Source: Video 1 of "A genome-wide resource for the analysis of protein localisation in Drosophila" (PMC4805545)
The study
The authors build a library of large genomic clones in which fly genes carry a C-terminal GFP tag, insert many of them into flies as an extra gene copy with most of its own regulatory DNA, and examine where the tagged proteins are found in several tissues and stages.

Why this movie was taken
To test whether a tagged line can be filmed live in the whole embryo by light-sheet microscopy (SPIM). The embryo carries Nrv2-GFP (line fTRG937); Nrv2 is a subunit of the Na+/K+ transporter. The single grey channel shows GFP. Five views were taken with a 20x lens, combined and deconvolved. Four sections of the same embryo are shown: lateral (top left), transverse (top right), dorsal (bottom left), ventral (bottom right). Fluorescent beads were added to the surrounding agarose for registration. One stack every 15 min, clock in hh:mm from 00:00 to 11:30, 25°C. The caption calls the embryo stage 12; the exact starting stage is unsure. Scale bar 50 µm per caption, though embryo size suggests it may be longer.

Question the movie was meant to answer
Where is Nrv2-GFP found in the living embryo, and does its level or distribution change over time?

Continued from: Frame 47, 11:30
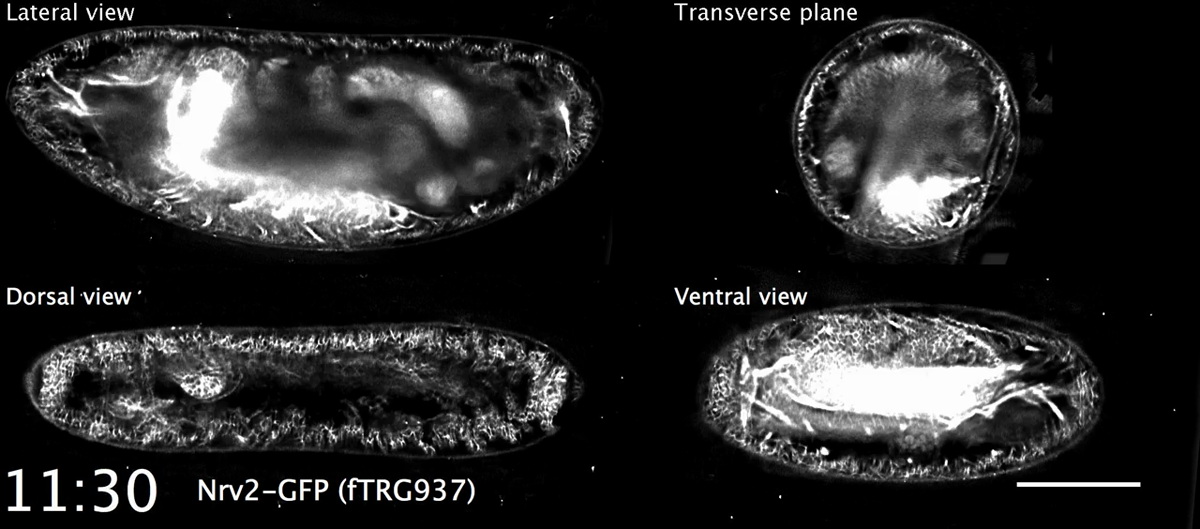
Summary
The embryo builds its body plan while cells stock their membranes with Nrv2, a β subunit that helps the Na+/K+ pump reach the cell surface. At 00:00 superficial cells are only faintly outlined. The germ band retracts from about 00:30 to 03:00, exposing the yolk dorsally, and epidermal membranes gradually sharpen. The epidermal sheets then close the back, nearly meeting behind the head at 04:30 and closing most of the remaining gap by 05:15–05:30, while the head involutes and the midgut encloses and later subdivides the yolk.

A faint neuropil ladder is traced by 04:30, clear by about 05:00 and strong by 06:00; the brain core follows by 07:15. Peripheral nerves also become Nrv2-rich. The cord condenses over the same period: the repeat between commissures, steady until about 05:15, is some 36% shorter by 07:30 and 40% by 08:30. The rear end then keeps retreating, leaving nerves spanning to the tail. Irregular shifts from about 08:00 suggest twitching, and large swings and recovery at 11:00–11:30 fit muscle-driven rolling. The sequence fits stages 12 to 17, with Nrv2 supply growing most in the nervous system, probably preparing it for electrical activity.

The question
The movie answers partly. Nrv2-GFP outlines epidermal and hindgut cells and is most concentrated in neuropil and nerves. Both its level and its distribution change: outlines are faint at 00:00, clear in epidermis and modest in the nerve cord at 04:30, and far exceeded by the neuropil by 07:30. Signal around the cord's cell bodies climbs from about 08:30 and is strong by 10:30. The ordering of tissues is clear: epidermal outlines brighten roughly threefold between 00:00 and 06:00 but rise only modestly from 06:00 to 07:30, while neuropil climbs to saturation. The final level is not clear, because neuropil saturates the display, and rolling changes the sections. Yolk glow is probably autofluorescence. The movie cannot separate neuronal from glial Nrv2, and one embryo with an extra tagged copy does not measure native amounts.

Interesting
First, neuropil brightens at 05:00–06:00, at least two hours before probable twitching. The first twitches are themselves muscle-driven in other work, with nerve-driven contractions later still (PMC3631234). Pump supply may therefore precede activity, rather than respond to it. The order is fairly secure, but silent neural activity is untested. Calcium imaging alongside Nrv2-GFP, and silencing neurons, would test dependence.

Second, the neuropil brightens just as the cord shortens. Packing could concentrate membrane, but the early phase of condensation conserves volume in other work (PMC10390342), so added Nrv2 is more likely. Ensheathing glia, which carry Nrv2 in larvae, have not yet covered the neuropil at stage 16 (PMC8569210), so axons or other glia are better early candidates. Signal around cell bodies rises later, from about 08:30. Cortex glia may wrap neurons later than axons or neuropil glia acquire Nrv2. I am moderately confident in the rise but unsure of its source, since movement and blur from saturated neuropil could contribute. Unsaturated imaging with glial and neuronal membrane markers, and cell-type-specific knockdown of the tag, would separate these.

Third, the probable amnioserosa stays much fainter than the adjoining stretched epidermis at 04:30. It may make less Nrv2, or its thin, flat cells may simply offer less membrane per section. Confidence is low to moderate; comparing Nrv2-GFP with a general membrane marker, plus *nrv2* RNA staining, would decide.

